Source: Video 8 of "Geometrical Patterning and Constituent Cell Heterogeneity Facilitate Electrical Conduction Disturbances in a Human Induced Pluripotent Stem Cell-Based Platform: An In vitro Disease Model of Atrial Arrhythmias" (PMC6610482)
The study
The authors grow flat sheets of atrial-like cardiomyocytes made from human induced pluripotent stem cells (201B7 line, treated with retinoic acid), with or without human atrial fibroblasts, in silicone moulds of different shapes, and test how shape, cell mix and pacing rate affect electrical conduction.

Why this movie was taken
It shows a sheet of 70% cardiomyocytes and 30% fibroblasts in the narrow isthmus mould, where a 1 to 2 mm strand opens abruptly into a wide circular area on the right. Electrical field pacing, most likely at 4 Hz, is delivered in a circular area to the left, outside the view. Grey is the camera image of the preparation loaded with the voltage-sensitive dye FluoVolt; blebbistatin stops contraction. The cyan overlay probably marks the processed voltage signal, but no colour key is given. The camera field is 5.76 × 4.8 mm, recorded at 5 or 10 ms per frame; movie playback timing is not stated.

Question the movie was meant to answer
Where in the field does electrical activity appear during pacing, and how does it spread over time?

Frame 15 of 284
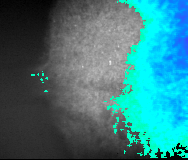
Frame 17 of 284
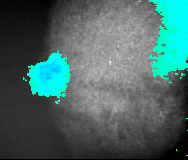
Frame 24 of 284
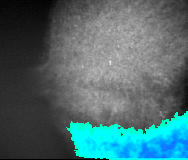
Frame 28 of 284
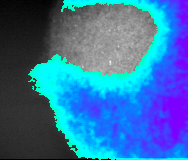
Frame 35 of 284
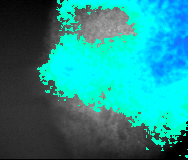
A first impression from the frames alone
Pocket invasion may be gated by arrival timing of two waves, not only by 2:1 refractoriness. Frames: on spared beats (5-15, 43-51, 80-90) the mouth fires just before the lower border, and its strand end is already repolarizing (frames 9-11, 46, 84) when the lower front reaches the pocket. On invaded beats (28-33, 65-70) the mouth fires several frames after the lower border, just as that front arrives, and the isthmus-side edge of the pocket is recruited. Because 3:2 locking fixes this timing, timing and rest interval are completely confounded in this movie. Inference: the pocket could act as a coincidence detector that fires only when current from the mouth side and from the lower front overlap, so the alternation would follow from relative phase without intrinsic 2:1 block.

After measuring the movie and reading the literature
Skipped heart-sheet patch mostly follows rest time
A patch of a paced human heart-cell sheet fires only on every second wave, and the alternating wave timing the first reader saw is real, but in a faster-paced movie of the same sheet the right part of the patch fires after longer rest at a similar delay with the mouth silent, so two waves need not meet there.

In this sheet of atrial-like cells and fibroblasts, waves enter the wide area from below and from the isthmus mouth. A patch above and ahead of the mouth fires on every second distal wave. The first reader saw that mouth timing alternates too, and proposed that the patch fires only when two waves overlap.

The timing is real. The overlay shows three mouth beats per two distal beats, as in Figure 7A. The mouth leads the lower border on 8 of 8 spared beats and trails it by 4.2-5.0 frames on 7 of 7 invaded beats. The pocket core lights on 0 of 8 and 7 of 7. Within this movie, rest and delay cannot be separated.

The invaded mouth beat is not clearly a second arrival: activation runs backward from the wide area into the strand on 7 of 7 invaded beats, and outward on 8 of 8 spared beats. The pocket is also spared along right and top rims, far from the mouth.

Movie 9, the same sheet at 4.5 Hz, breaks the confound for the right flank only. In Movie 8 this flank fails on 8 of 8 odd waves, after about 19 frames' rest, with the front arriving 8-9 frames after mouth onset and the mouth dark or nearly so. In Movie 9 it fills on 5 of 5 waves with the mouth dark at half-fill, about 4-8 frames after mouth onset; rest was 42-48 frames in the four where it is known. Similar delay, longer rest, opposite outcome. This meets the reader's criterion of invasion with the mouth silent.

Evidence that does not help: the shortest Movie 9 rest (about 29 frames) had the mouth lit. All 6 full invasions pass half-filling with the mouth lit, and the one partial wave had it dark. The left flank therefore remains untested; its single failure followed only about 18 frames' rest.

The best reading is ordinary 2:1 block in a slow-recovering patch, about 75%. Movie 5, a different preparation without fibroblasts, gives 6 distal responses to 12 mouth beats, each about 5 frames after the mouth, so no second wave is needed for alternation there. The cause of slow recovery is inference.

The paper reports regional and 2:1 block but plots midline points, not this pocket. Simulations of slow-recovering heterogeneities show the principle. Limits: one coculture preparation, two pacing rates, a thresholded overlay, filtered data.

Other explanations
Coincidence gate for the whole pocket, about 5%. For: delay separates 15 of 15 Movie 8 beats and the mouth is lit on 6 of 6 full Movie 9 invasions. Against: right flank fires with mouth dark, 5 of 5 waves; mouth swept backward on 7 of 7 invaded Movie 8 beats.
Mouth help limited to the left, isthmus-side flank, about 12%. For: 6 of 6 full left invasions start with mouth lit; the 1 failure on a distal wave (0.25, frame 230) has it dark. Against: that flank had been lit at 204 and again with the mouth at 212-214, so rest was only about 18 frames. Not excluded.
Concealed penetration by the preceding mouth beat, about 10% as contributor. For: mouth fires 8-9 frames before the spared front stalls. Against: at similar delay two Movie 9 waves fill the right flank. Sub-threshold voltage is hidden by the overlay.
Display threshold artefact, under 5%. 'Spared' means below threshold, but the same pixels light strongly on alternate beats.

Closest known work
PMC6610482 (opened, source): regional, 2:1 and omnidirectional block and alternans. Left as new: only this pocket's 2:1 pattern within a 3:2 rhythm, and the timing test.
PMC5681702 (opened, passages), nearest outside paper: simulated fibroblast clump with high-frequency pacing and uneven recovery inside and outside the clump. Same principle; differs as ventricular simulation aimed at reentry.
PMC4935945 (opened, passages): pacing faster than a heterogeneity's refractory period gives wavebreak; dynamic Wenckebach block, simulated.
PMC6062105 (opening of abstract only, not opened): wavefront collisions around micro-obstacles; no gating of a refractory region.
My searches for summation of converging waves returned nothing relevant; classical summation work is from memory only.

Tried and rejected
Whole-pocket rest versus delay across both movies: both still separate success from failure, so not decisive.
The 29-frame premature wave as proof of a rest threshold: dropped, because the mouth was lit during right-flank filling.
Continued pocket filling to 0.40-0.41 after the mouth went dark (frames 229-231): kept only as partial invasion, since it did not complete.
Rim contact fraction on spared beats: threshold-dependent.
Midline point in Movie 9 as 'coincidence without firing': at the pocket's lower edge and near threshold.
Origin of the lower wave: outside the field, unresolved.

